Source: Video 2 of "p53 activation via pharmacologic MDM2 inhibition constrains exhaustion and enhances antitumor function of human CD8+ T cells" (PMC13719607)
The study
The authors activate human naïve CD8+ T cells with anti-CD3/CD28 and IL-2, with or without Navtemadlin, a small-molecule inhibitor of MDM2 (the negative regulator of p53), and test how this affects the T cells' differentiation and function.

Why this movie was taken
It appears to belong to the tumour-killing assay. T cells given a TCR against the tumour antigen MAGE-A4 on day 2 were moved on day 6 to medium without IL-2, with no further drug, and co-cultured with MAGE-A4-positive M407 human melanoma cells. Melanoma cells carry a nuclear red fluorescent protein (red); no label is described for the T cells, seen only in the grey transmitted-light image. Single panel, Incucyte S3 live imaging, one picture every 2 h for 160 h. Field 0.67 x 0.67 mm; scale bar 100 (evidently µm). No clock is printed. Unsure: whether these T cells were made with 1 µM Navtemadlin or with vehicle only, and which effector-to-target ratio (1:1, 1:5 or 1:10) is shown.

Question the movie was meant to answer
What happens to the number and appearance of the red melanoma cells, and to the cells around them, over the co-culture?

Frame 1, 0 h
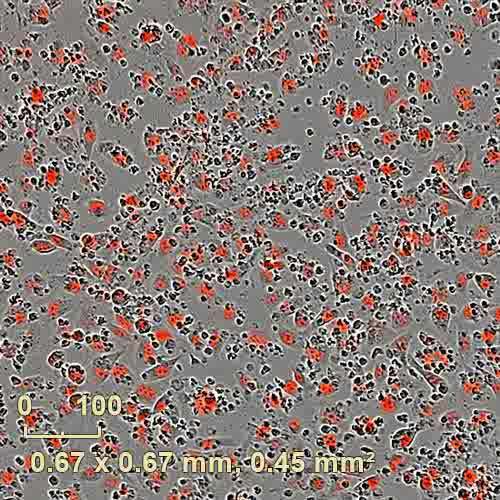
Two human cell types share this well: adherent M407 melanoma cells, reporting through a nuclear red fluorescent protein, and unlabelled CD8+ T cells carrying a TCR against MAGE-A4. Melanoma cells display MAGE-A4 peptide on HLA class I. In general, a T cell that recognises it forms a synapse and releases perforin and granzymes, which trigger apoptosis, and secretes IFN-γ, which can slow tumour growth. The assay asks whether killing outpaces melanoma division when T cells have no added IL-2 and must rely largely on antigen-driven signals to persist. Stabilising p53 by blocking MDM2 during priming might alter that staying power, but which T cells these are is unknown.

At 0 h the targets are abundant, with fluorescent nuclei throughout the field. Some melanoma cells are still spindle-shaped and attached, while others are rounded. Small round cells about 8–10 µm across, most likely T cells, already crowd around many nuclei and leave bare substrate between, so contact probably began before this first image. This clustering fits antigen recognition, though adhesion or settling could contribute. Some clusters look granular and some nuclei are dim. That could mean early death, but also uneven reporter expression or focus, so one frame cannot establish killing.

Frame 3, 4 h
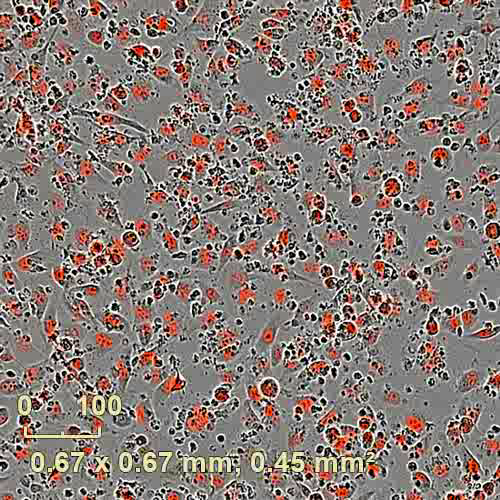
The T cells are still engaging the melanoma cells, but over these 4 h they have not clearly reduced their number: fluorescent nuclei remain about as plentiful as before. Small round cells stay packed around many targets, and one large cluster near the lower part of the field keeps its bright nuclear signal and its ring of attached cells throughout, so prolonged contact does not quickly extinguish the reporter. That doesn't rule out lethal hits, since a cell can commit to apoptosis before its fluorescent protein leaks out or degrades.

More melanoma cells now appear as large, refractile spheres about 20–27 µm across, still fluorescent inside. They have probably lost adhesion, either through early death or through rounding for mitosis; without visible division or fragmentation I can't separate the two. Other melanoma cells remain spread or spindle-shaped, including some with few T cells attached. Fine particles between cells seem more common, possibly debris from dying targets or T cells.

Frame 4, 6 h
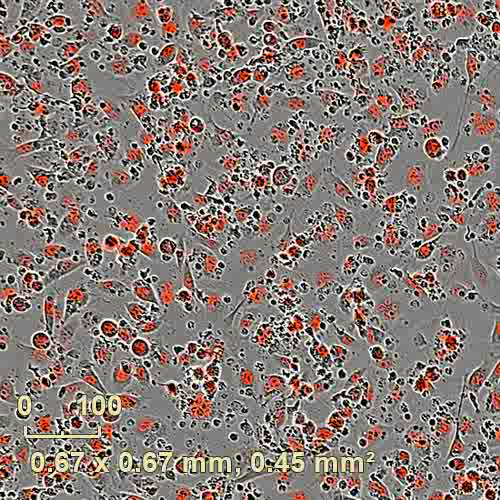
The melanoma population is still holding under T-cell contact: fluorescent nuclei remain about as plentiful as at 4 h, so any killing is not yet outpacing survival and division. The contacts themselves are being rearranged. The persistent lower cluster keeps its fluorescent core, while more round cells, some fluorescent, now gather just above it. T cells probably crawl between targets, and activated T cells can also adhere to one another, so aggregation need not mean killing.

The large refractile spheres are turning over. The one near the lower cluster is no longer recognisable, while several appear where none stood 2 h earlier. Completed mitoses, or dying cells that detach and drift, would both fit. Some melanoma cells have lumpy, lobed outlines that suggest apoptotic blebbing, but attached T cells could produce the same appearance. Other melanoma cells keep long processes and remain attached, so damage, if under way, is uneven.

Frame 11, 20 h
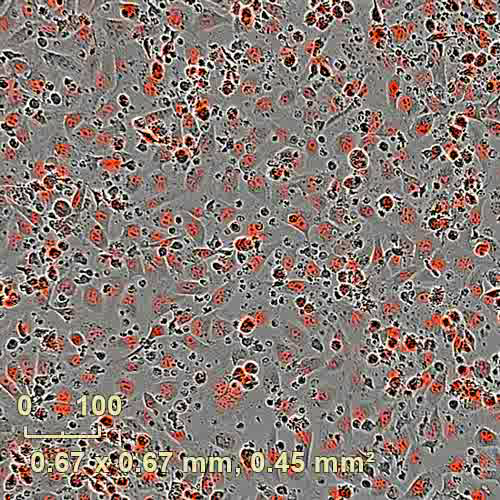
The melanoma population is holding its ground and spreading out rather than collapsing. By 20 h many targets are flat, broad cells with evenly spaced, still fluorescent nuclei, and they cover substrate that was bare at 6 h. Fluorescent nuclei remain about as plentiful, so losses are roughly balanced by division and survival. Many nuclei are paler, but in attached cells this more likely reflects thinner, flatter nuclei than death.

Large refractile spheres were common around 8–12 h and are sparser now. Some probably rounded for mitosis and re-spread, and closely paired nuclei fit that, although detachment of dying cells could also remove spheres.

The T cells now sit less uniformly around the targets. Many flat melanoma cells have few attached, while round cells, some fluorescent, gather in compact clumps. Dark, granular clumps and scattered particles suggest that some cells are dying. What is probably the same lower cluster keeps its broad fluorescent core with far fewer cells around it, so that target apparently survived long contact.

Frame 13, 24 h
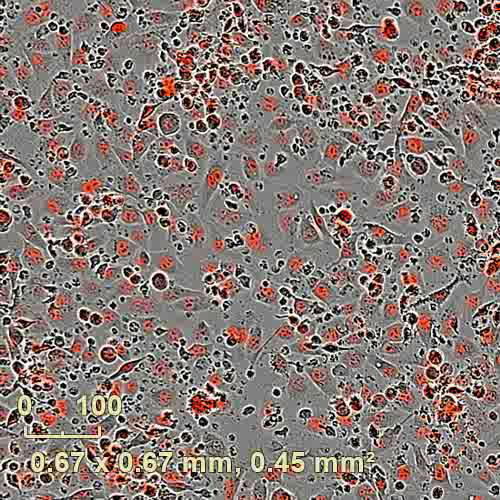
The melanoma population still holds its numbers at 24 h, but its cells are sorting into two states. Flat cells with evenly fluorescent nuclei persist with few T cells on them, while rounded fluorescent cells, many too large to be T cells, gather with T cells into broader clumps. Some of these may be dying, but rounding and clumping alone do not show it.

The target in the lower cluster now looks less safe than I suggested at 20 h. Its broad fluorescent core persisted at 22 h, then became smaller, brighter and ragged by 24 h. Retraction with nuclear condensation, as in apoptosis, would fit, though so would aggregation or simple rounding.

A few large isolated spheres have appeared, some with diffuse signal filling the cell. Mitosis is plausible, because a nuclear reporter disperses when the envelope breaks down. Elsewhere, a spindle cell with a beaded process may be retracting under stress.

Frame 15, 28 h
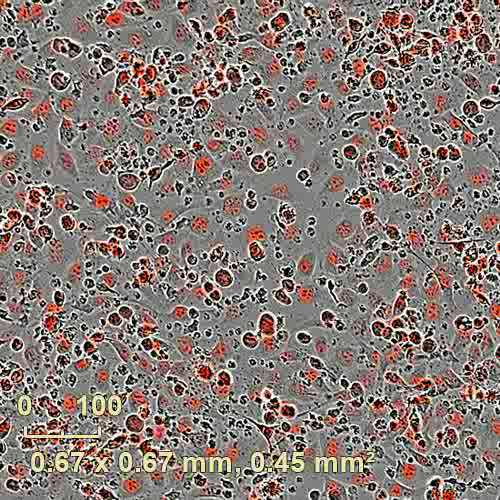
Melanoma cells are rounding up more often, while others look as if they are breaking apart, so division and death are probably both under way and still roughly balanced. Large fluorescent spheres, few at 24 h, are scattered widely at 26 and 28 h, many away from the T-cell clumps. A few contain a bar-like dark band or have an elongated, paired outline, as expected of metaphase and cytokinesis, though early apoptotic rounding cannot be excluded.

Death looks likelier in cells that have become lumpy, granular bodies. The retracted target in the lower cluster is one: its ragged core became a compact granular ball by 26 h, which strengthens the apoptotic reading over simple rounding. Another round cell holds a vacuole-like bright interior at both 26 and 28 h, possibly from swelling or stress.

The broad clump of rounded cells in the lower right has loosened by 28 h. Flat melanoma cells with intact fluorescent nuclei still persist between the clumps, so T cells have not cleared the monolayer.

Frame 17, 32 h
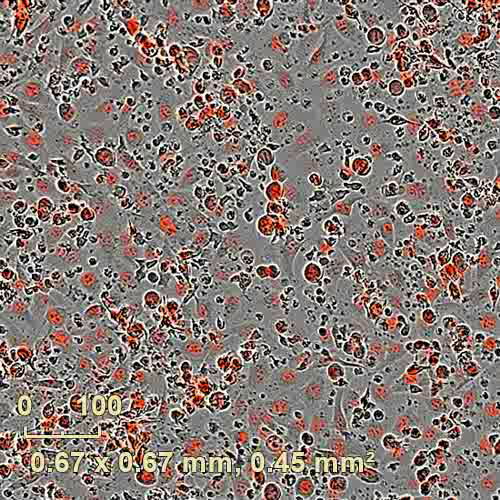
The melanoma population still withstands the T cells at 32 h: flat cells with intact fluorescent nuclei remain widespread, with no clear fall in number, so division and survival are probably still offsetting death.

Large fluorescent spheres persist, and two show a central dark bar that could be a metaphase plate. A tightly joined fluorescent pair near the middle could be daughters separating, though two dying cells in contact would look similar. More rounded fluorescent cells now form short chains and clumps with T cells among them, where lumpy outlines and surrounding particles fit apoptosis. At 30 h, one large sphere was pale and nearly featureless, as if swollen and losing its contents; I cannot find it at 32 h, so it may have lysed or drifted.

Many attached nuclei cannot be matched confidently across these 2 h steps, through migration or a shifted field. This weakens my earlier account of a single target dying in the lower cluster.

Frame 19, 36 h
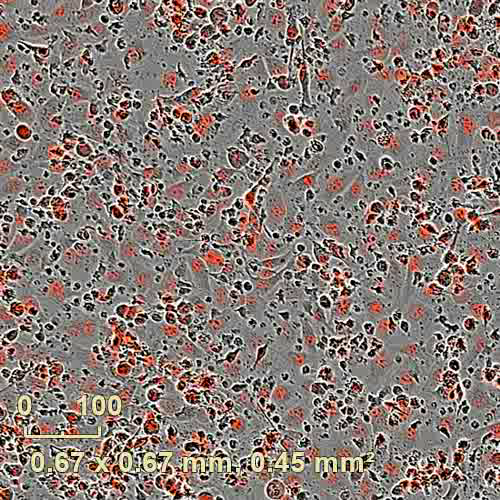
The melanoma population still holds at 36 h, with flat cells and intact fluorescent nuclei widespread, but more of its members look strained. Several have become narrow, dense bodies with long, thin processes, one pair near the top and another at the centre with fluorescent material along it. They probably pulled in their cytoplasm while the tips stayed anchored, as stressed or dying cells can, although migrating melanoma cells also take this shape.

Large fluorescent spheres are sparser than at 32 h, and the joined chain of them at the centre is no longer recognisable. Mitotic cells re-spreading, or dying cells breaking up or detaching, would both explain this.

Small round cells, mostly T cells, remain plentiful, so the T-cell population has not collapsed without added IL-2. Many sit in ragged clumps around bright, irregular fluorescent fragments, which fits local killing. One granular clump right of centre has little fluorescence, and could be a dead target's remains or T cells adhering to each other.

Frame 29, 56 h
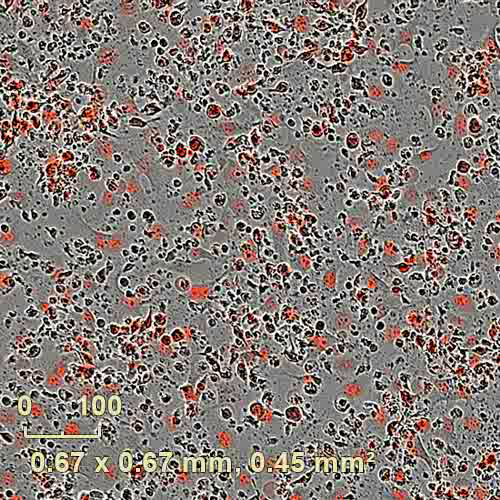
The balance has begun to tip toward the T cells between 36 and 56 h. Fluorescent melanoma nuclei, especially the pale ones of flat cells, are now visibly sparser, while small, mostly non-fluorescent round cells are more numerous and fill broad patches between them. The change builds gradually, without a single wave of death. T cells have probably divided on antigen stimulation despite the lack of added IL-2, perhaps using IL-2 they secrete themselves. Fragments of dead melanoma cells and uneven settling could add to the apparent gain.

The remaining fluorescence is increasingly gathered in ragged clumps with T cells, notably at the left and right edges, which fits targets being killed and pulled together. A few pale, thin-walled outlines with little or no nuclear signal may be lysed cells. Clearance is still incomplete: flat cells with intact nuclei survive between clumps, and large fluorescent spheres keep appearing, some possibly mitotic. So the balance of growth and death I described through 36 h no longer seems to hold.

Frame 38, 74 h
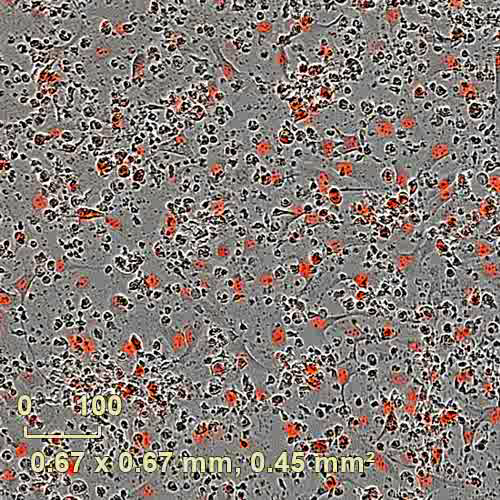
The T cells have pressed their advantage further without clearing the targets. Between 56 and 74 h fluorescent bodies fall by about another fifth, and nearly all of that loss lies in the clumps and among pale signals. The ragged masses at the left edge break up, and several clumps at 74 h are mostly non-fluorescent round cells: dying targets have probably lost their reporter or dispersed, leaving T cells and debris.

Flat melanoma cells outside the clumps hold their number, so this remnant survives or replaces itself. Its nuclei have become about a third brighter and slightly smaller, so the survivors stand out more. The brightest cells may have been spared, or cells may have spread less; a change in reporter expression is also possible.

Large fluorescent spheres are also fewer, so fewer melanoma cells may be dividing, perhaps restrained by IFN-γ, or fewer may be rounding up to die. Several survivors extend long, thin processes, consistent with migration or partial retraction. T cells remain abundant without added IL-2 but are no longer clearly increasing. Many survivors have few attached, so antigen loss, T-cell dysfunction or limited contact could all explain persistence.

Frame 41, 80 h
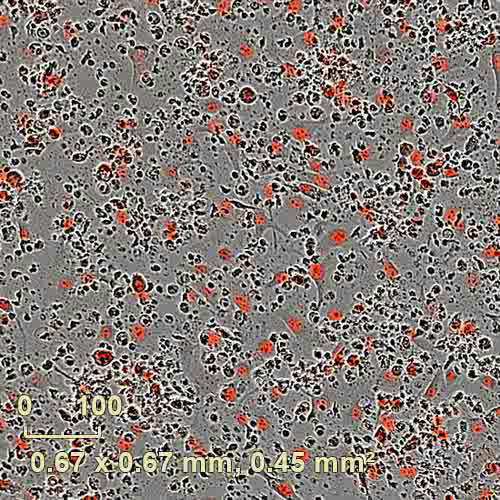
The melanoma cells and T cells remain in a stalemate. Flat targets with intact fluorescent nuclei still lie between the clumps at 80 h, and their number shows no clear fall since 74 h, so survivors are persisting or being replaced by division about as fast as others die.

T cells are regrouping more than spreading. Right of centre, a clump that held several bright targets at 74 h becomes a broader patch of mostly non-fluorescent small cells. The targets there may have died and lost their reporter, or moved off, since T cells also adhere to one another. Just above it, several compact fluorescent cells now touch, which could be recent divisions, retraction or early killing.

A few large fluorescent spheres, roughly 25 µm across, are again scattered across the field. Some may be mitotic, which would argue against the lasting growth arrest I raised at 74 h, but none visibly divides, and dying cells round up too.

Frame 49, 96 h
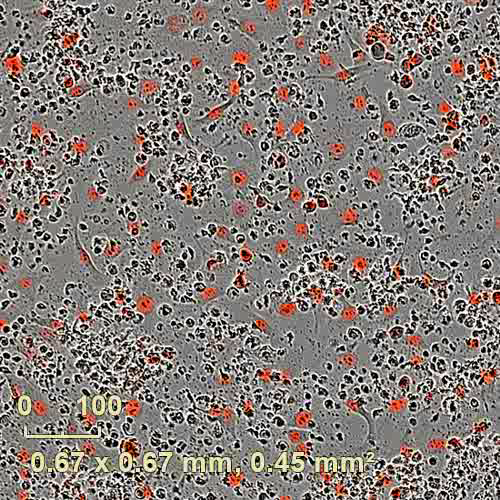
The stalemate holds through 96 h: melanoma cells die locally in T-cell clusters, but the population shows no clear decline, and flat survivors with compact fluorescent nuclei still lie between the clusters. The group of touching fluorescent cells I noted above the right-of-centre clump tightens over about 6 h, becomes ragged as small cells gather, and is mostly unrecognisable as a group by 96 h. That favours killing with dispersal over division alone, though survivors could have crawled away. The clump beneath it compacts, then loosens, with little fluorescence left. A granular oval body lacking nuclear signal, in the upper right, is probably a dead melanoma cell.

Replacement is harder to show. Near the centre, a large fluorescent sphere at 82 h touches a second rounded fluorescent body by 84 h, and two such bodies are still in contact at 88 h. At 90 h a ragged body among small cells lies beside a smoother, flatter nucleus. A division with one injured daughter would fit, but so would two neighbours meeting, one of which is then attacked. T cells remain abundant, and their broad, largely non-fluorescent aggregates leave many targets lightly contacted, so uneven engagement probably helps survivors persist.

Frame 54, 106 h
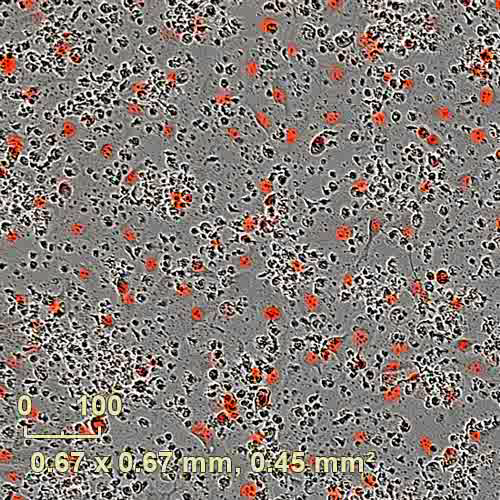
The stalemate continues to 106 h, with killing still local: compact fluorescent melanoma nuclei remain scattered between the T-cell clumps, without a clear population-wide fall. One target above and right of centre shows a likely death. It is rounded and fluorescent at 102 h, then becomes an oval, granular body that has lost most of its nuclear signal by 106 h. That fits membrane failure and reporter leakage better than mitosis, although the fatal hit itself can't be seen. Near the centre, a group of rounded fluorescent cells that formed by about 100 h also becomes lumpy and dimmer, suggesting apoptosis with dispersal.

By contrast, one strongly fluorescent cell beside the central clump stays almost in place for the whole 10 h, so nearby T cells don't guarantee killing.

Many small cells now look darker and more angular, amid fine debris. Some T cells may be shrinking or dying without added IL-2, though motile T cells also change shape and plenty remain.

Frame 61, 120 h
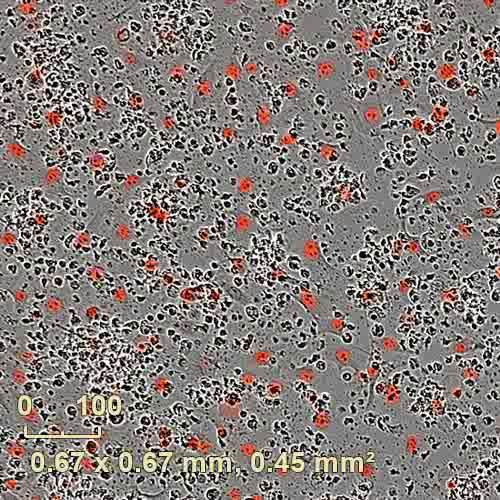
The melanoma population is eroding slowly by 120 h: fluorescent bodies are about a fifth fewer than at 80 h, mostly lost from the T-cell clumps, while attached survivors nearly hold their number. Single targets show death more clearly. In the lower part of the field, a dense, rounded melanoma cell becomes teardrop-shaped by 110–112 h and granular by 116 h. By 118 h what is probably the same cell has a smooth bubble about 25 µm across beside its granular remains, filled with faint, even signal that pales by 120 h. The nuclear reporter has probably spilled into a ballooning membrane, as in late lytic death. Granzyme B or caspase-3 can cause this by cleaving gasdermin E in some tumours (PMC12187758), but secondary necrosis after apoptosis would look similar.

Below the central clump, a rounded fluorescent cell at 108 h turns ragged among small cells by 110 h and fragments by 112 h, so visible break-up can take only hours.

A nearby attached cell keeps its bright nucleus for all 14 h and extends a thin process, with few T cells on it. Such survivors probably maintain the population, while T cells remain abundant and clustered elsewhere.

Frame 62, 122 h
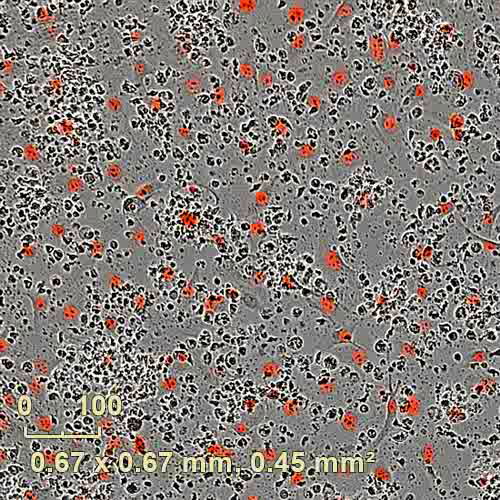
T cells are finding new targets within this 2 h interval, while the melanoma population as a whole holds. Above the centre, one target with a smooth oval nucleus and few neighbours at 120 h is capped by several small cells at 122 h, and its nuclear signal looks irregular. An exposed target above the central clump also gains round cells around it. T cells have probably crawled onto both: the whole field shifts together, but these contacts change relative to neighbouring nuclei. Early apoptosis could explain the ragged nucleus, though overlying cells could also mask it.

The ballooned cell in the lower field is no longer recognisable. Its pale, diffuse contents have probably dispersed after membrane rupture, which supports late lytic death, although the remnant could have detached.

Right of centre, a clump keeps pale, broken fluorescence inside a looser group of cells, so a probably dying target's reporter can linger. Most other attached nuclei stay compact and bright, so killing remains local.

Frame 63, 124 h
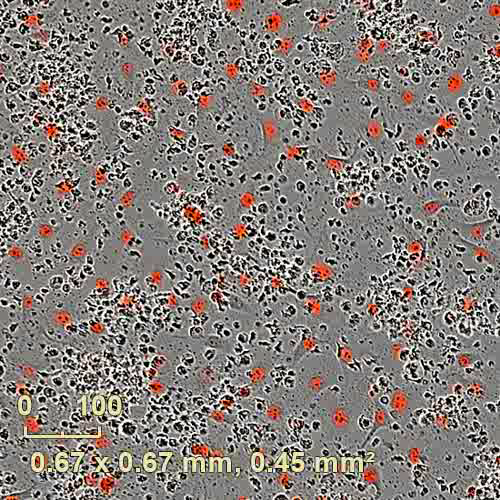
T cells are letting go of some targets as they gather on others, so many contacts last less than 2 h and need not kill. The target above the centre that small cells had capped at 122 h is nearly uncovered again, with the smooth, oval, evenly fluorescent nucleus it had at 120 h. Its ragged look at 122 h was therefore probably overlying cells, not the early apoptosis I suggested, although a delayed death remains possible.

A neighbouring melanoma cell just above it, lightly contacted at 122 h, now sits inside a dense cluster yet keeps its nuclear signal. Near the top edge, another nucleus that was oval becomes pale and broken among small cells. That would fit killing, but masking could again mislead.

In the clump right of centre, the pale, broken fluorescence lies at the lower edge while the T cells sit mostly above it, as if they were moving off a dying target. Most attached nuclei remain bright, so brief or ineffective engagement probably contributes to the stalemate.

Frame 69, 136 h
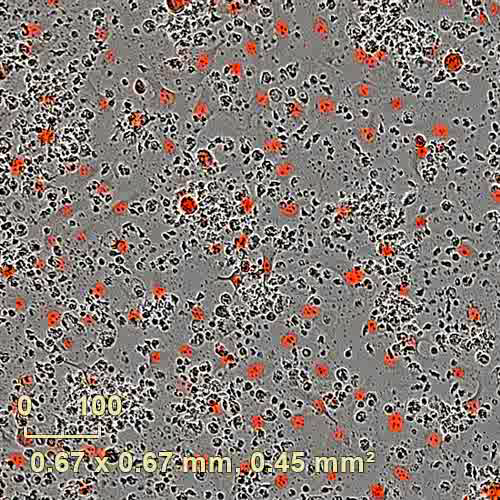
Melanoma cells are still dividing at 136 h, and this interval gives the clearest division so far. In the lower field, a flat target with few T cells on it keeps a smooth nucleus to 128 h, becomes a large fluorescent sphere by 130 h, then leaves two paler nuclei close together at 132 h, which stay fluorescent and move apart by 136 h. Rounding, splitting and re-spreading within hours fits mitosis, not apoptosis, and weakens the lasting growth arrest I raised at 74 h. Another long-flat, bright cell at the upper right has just rounded at 136 h and may follow.

Rounding has another outcome beside the clump left of centre: one target becomes a compact sphere by about 130 h and is still round at 136 h. That is long for normal mitosis, so it may be arrested or dying.

T cells remain abundant but mostly clumped, and attached nuclei show no clear overall fall. Division among lightly contacted targets therefore probably helps replace those killed.

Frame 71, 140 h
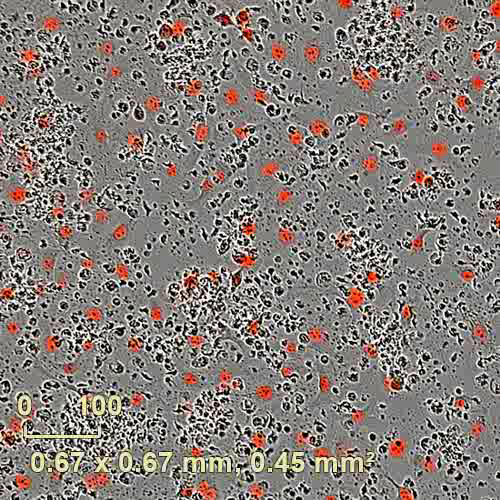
Melanoma cells are still replacing themselves at 140 h, with two probable divisions in 4 h. The upper-right cell that had rounded by 136 h becomes a tightly joined fluorescent pair at 138 h, and two separate, attached nuclei lie nearby at 140 h, so its rounding was probably mitosis. Below and right of the central clump, a flat target with one nucleus at 136 h gives way to two pale, touching bodies at 138 h, then two smaller, brighter nuclei about 30 µm apart. The pale stage alone could pass for lytic swelling, but the recovery of compact nuclei favours division.

The long-rounded target left of centre stays round to 138 h and is unrecognisable at 140 h. A ragged fluorescent body now sits among T cells below, where the clumps have merged. That may be its remains, favouring death, but identity is uncertain because the clump moved too.

Attached nuclei show no clear overall fall, so the stalemate continues.

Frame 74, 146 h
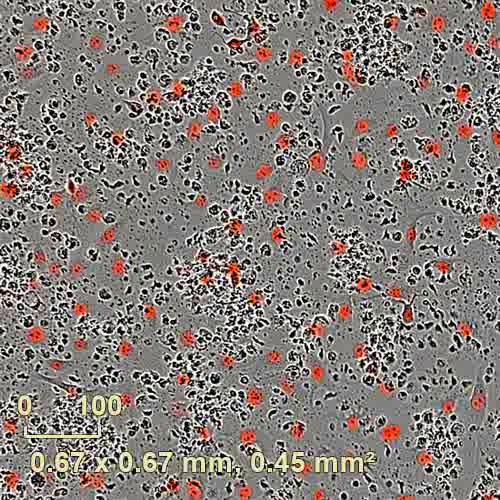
Melanoma cells are still replacing losses at 146 h, with another probable division. Beside the right-of-centre clump, a large target with a bright nucleus rounds up by 142 h. By 144 h two fluorescent nuclei lie about 35 µm apart where it stood, and they separate further by 146 h. That favours mitosis over killing, although a neighbour crawling in could be the second nucleus.

T-cell aggregates move as loose groups. The clump near the top left leaves one target and settles around others below it within 2 h, moving roughly 50 µm while nearby nuclei keep their arrangement. Either crawling or passive drift would fit, and the abandoned target keeps its nuclear signal.

A target above the centre also migrates some 45 µm, and a thin curved edge nearby may be its spread lamella. Farther right, a target among T cells turns round and dark-rimmed, then ragged by 146 h, possibly dying. Attached nuclei show no clear overall fall.

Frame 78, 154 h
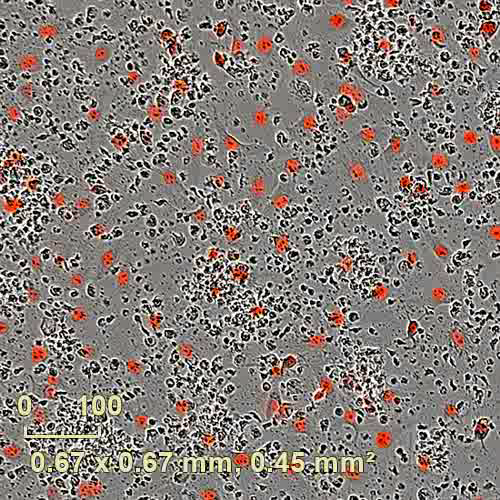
Melanoma cells are still replacing losses at 154 h, with one clear probable division whose two products behave differently. Above and right of the centre, a large dark-rimmed fluorescent sphere appears at 148 h beside a resident nucleus that stays attached. It becomes two touching spheres by 150 h. By 152 h one has probably flattened, leaving a pale nucleus, while the other is still rounded and dark-rimmed at 154 h. That may be slow re-spreading or injury. The migrating target with the lamella vanishes as the sphere forms, but it lay about 75 µm away 2 h earlier, much farther than it had been moving per interval, so its being the parent is uncertain.

Touching nuclei do not prove division: in the central clump, two already separate targets meet at 148–150 h and part again by 154 h.

In the lower field, a large sphere at 152 h gives way to pale, diffuse fluorescence at 154 h, which could be new daughters or reporter leaking from a lysed cell. T cells remain abundant in clumps, and attached nuclei show no clear overall fall, so the stalemate continues.

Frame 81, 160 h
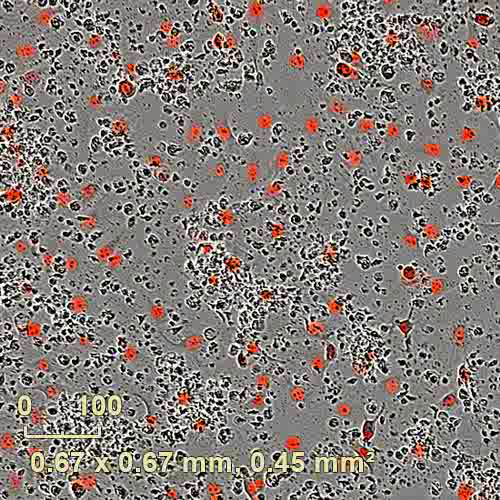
The melanoma population ends the 160 h recording uncleared, with division still offsetting visible losses. The pale, diffuse fluorescence I left open at 154 h in the lower field was most likely a dividing cell, not a lysed one: by 156 h it has gathered into one compact, elongated signal, which by 158 h is two touching nuclei, about 26 µm apart at 160 h.

Other targets are leaving the flat state. Right of centre, a bright, attached nucleus persists to 158 h, then the cell rounds into a dark-rimmed sphere by 160 h, with its outcome unseen. Farther down, what is probably a flat, lightly contacted target gives way by 158 h to a dense triangular body with a second fluorescent body beside it, and by 160 h the first is narrow with a long process. That suggests retraction under stress, though a division with damaged daughters, or a neighbour moving in, would also fit.

T cells remain abundant in shifting clumps, some around ragged fluorescence, so killing probably stays local. Without the treatment, ratio or a tumour-only control, this persistence can't be attributed to Navtemadlin.

